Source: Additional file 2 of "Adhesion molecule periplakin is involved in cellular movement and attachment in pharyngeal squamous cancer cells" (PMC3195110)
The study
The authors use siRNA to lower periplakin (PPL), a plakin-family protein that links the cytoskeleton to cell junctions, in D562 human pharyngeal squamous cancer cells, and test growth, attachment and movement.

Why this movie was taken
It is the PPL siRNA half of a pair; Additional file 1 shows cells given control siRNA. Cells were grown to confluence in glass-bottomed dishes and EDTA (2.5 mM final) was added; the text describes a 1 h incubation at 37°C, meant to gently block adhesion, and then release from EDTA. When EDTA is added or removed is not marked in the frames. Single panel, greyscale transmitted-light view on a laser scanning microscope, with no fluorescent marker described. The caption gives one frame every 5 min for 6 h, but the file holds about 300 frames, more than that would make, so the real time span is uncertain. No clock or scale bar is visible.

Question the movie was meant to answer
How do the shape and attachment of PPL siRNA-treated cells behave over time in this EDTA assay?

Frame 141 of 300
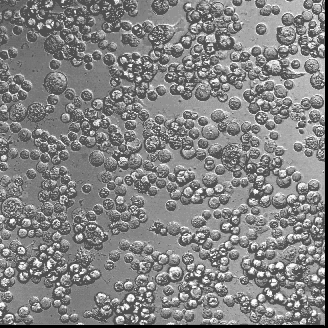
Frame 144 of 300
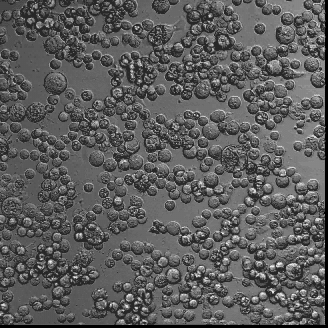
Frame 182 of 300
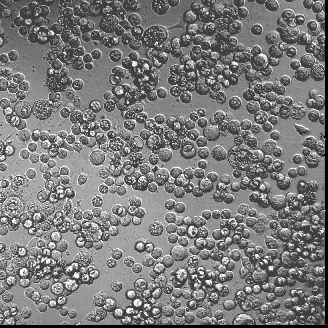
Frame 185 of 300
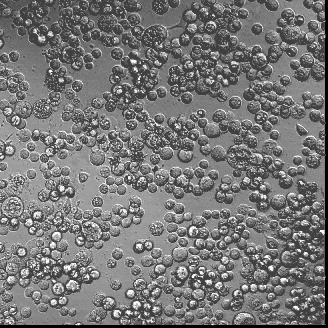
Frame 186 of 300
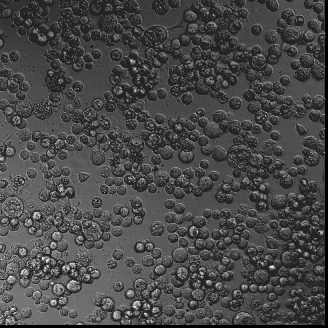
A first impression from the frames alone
Clear compartment opens, disappears, reopens, enlarges, then collapses with a thin veil thrown onto the glass. Frames: a crescent is present at about 144 to 171, absent or replaced by an outside dome near 180, returns about 206, enlarges by 231 to 257, lies within a round outline at 273 to 275, then by 282 to 284 the cell is a small dark core with a ragged veil. The repeated opening argues against one terminal swelling. Inference: cycles of fluid vacuole or giant bleb filling and emptying, driven by cortical pressure or osmotic leakage, or a partly internalised neighbour. The veil lies toward a knobbly neighbour, so traction between the two cells or a spreading lamella is also possible.

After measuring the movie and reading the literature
Clear pocket comes and goes before cell collapses
One unusually large, detached cancer cell slowly swells, shows a clear pocket on one side that fades from view and returns larger, and then abruptly shrinks to a dark core trailing a thin membrane.

This is one cell in one movie, with no dye or depth information. Filling, emptying and death are therefore untested; what follows is first what is seen.

After EDTA the PPL siRNA cells round up and stay round. One giant grows from 22 px wide at frame 60 to 32 px at frame 240. On its right side a smooth, granule-free zone appears inside the rim. Texture there, relative to the field, falls from 0.95 to 0.63 at frames 160-171, is back at 0.94 at 223-227, and falls to 0.34 at 235-249, while group medians on the opposite side stay 0.79-1.00. Low values fill 27% of the record on that side and 2% opposite. Single frames scatter, so I count two secure openings and one secure closure of five frames. An opening at 213-222 is weak, and the absence at 177-204 is hidden by an overlapping body.

That body is the bright dome. It does not replace the crescent: both are present at 173-176, and a smooth sausage is later seen on a small neighbour. By 252-280 the giant holds two clear areas or a divided lens. Within about four frames, 280-284, it shrinks to an 18-21 px core with a ragged veil, which by 294-300 is a rounded pale sac.

Of eight large single cells judged by eye at frame 240, only this one had a pocket. Two other collapses examined, a neighbour at 262-263 and a second giant at 162-163, were equally abrupt and had none. So the collapse looks ordinary for this dish and need not come from the pocket.

I favour vacuoles that enlarge, partly empty and refill, at 0.45. Rotation of a lasting pocket, at 0.3, remains a serious rival. Clearer texture goes with a larger cell over 24 hand-read frames (area -0.65), but in the 13 frames from 200 on the link is not firm (-0.39, p = 0.19), and the cell stays wide at some frames with little pocket.

A clear balloon forms in a control siRNA cell, so periplakin loss is not required. Eight and six frames of the attached-cell movies showed no such pocket.

The source paper says only that treated cells stayed spherical; Fig. 3 shows no pocket. Giant vacuoles in detached epithelial cells are known, but needed actin disruption, and EDTA alone gave none. Vacuole expansion and rupture is methuosis. What is left is an unproven, single-cell reappearance before collapse.

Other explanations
(a) A lasting pocket that rotates or shifts out of the single plane: about 0.3. For: it moves from right to lower right; neighbours shift; late width test inconclusive. Against: early association of clarity with size. Not separable without z-stacks.
(b) Hyaline bleb or cytoplasm lifted inside the rim: about 0.12. For: smooth, at the rim; neighbours bleb. Against: septa and two clear areas at f252-280, persistence over about 30 frames.
(c) Cell-in-cell with crescent vacuole, or escape of an inner cell: about 0.07. For: detachment favours entosis; a smooth body appears at the right edge at f173. Against: no complete inner cell outline seen; overlap suffices.
(d) Single necrotic swelling then lysis: about 0.04. Against: two secure openings with a closure between; core stays dark and changes shape to f300.
(e) Light, focus or splice artefact: about 0.02. Against: left sector steady in group medians, no duplicated frames.
Veil direction: pull by the knobbly neighbour cannot be excluded; it became knobbly at f263, about 18 frames before, and no pulling strand was resolved. A spreading lamella is unlikely because the veil rounds into a sac by f294-300.

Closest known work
NEAREST, opened by keyword: PMC11542918, giant unilocular vacuole, eLife 2024. Same: matrix-detached epithelial cells form large vacuoles that fuse into one filling most of the cell; reversible by gradual break-up on re-adhesion. Differs: MCF-10A with latrunculin; EDTA alone gave no giant vacuole and triggered anoikis; the vacuole protects. Left as new: a possible large pocket after EDTA without an actin drug, in a pharyngeal carcinoma cell, seen to fade and return before collapse; n = 1 and unproven as a vacuole.
Opened by keyword: PMC3118192, methuosis. Same: vacuoles fuse, cells round and detach, membrane disrupts. Differs: drug-treated glioblastoma over days, without typical cell shrinkage.
Abstracts only: PMC6023832 (acinar giant endocytic vacuoles that rupture or exocytose) and PMC9944300 (endothelial giant vacuoles as inverse blebs); PMC7817837 (blebs); PMC12524069 and PMC5505699 (entosis), a check. A search for periplakin knockdown with vacuoles gave no such report.

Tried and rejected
Automatic circle tracking: lost the cell or locked onto inner rims; its radii and smooth-patch areas dropped for hand-read outlines with a sector texture measure. Width as proof of emptying: weakened, since the late frames alone are inconclusive. Dome as part of the giant's cycle: rejected, dome and crescent coexist at f173-176. PPL-specific effect: not supported, a control cell also makes a clear balloon, and no rate was compared. Pocket as a common feature of giants: 1 of 8 at f240. Duplicates: none found.

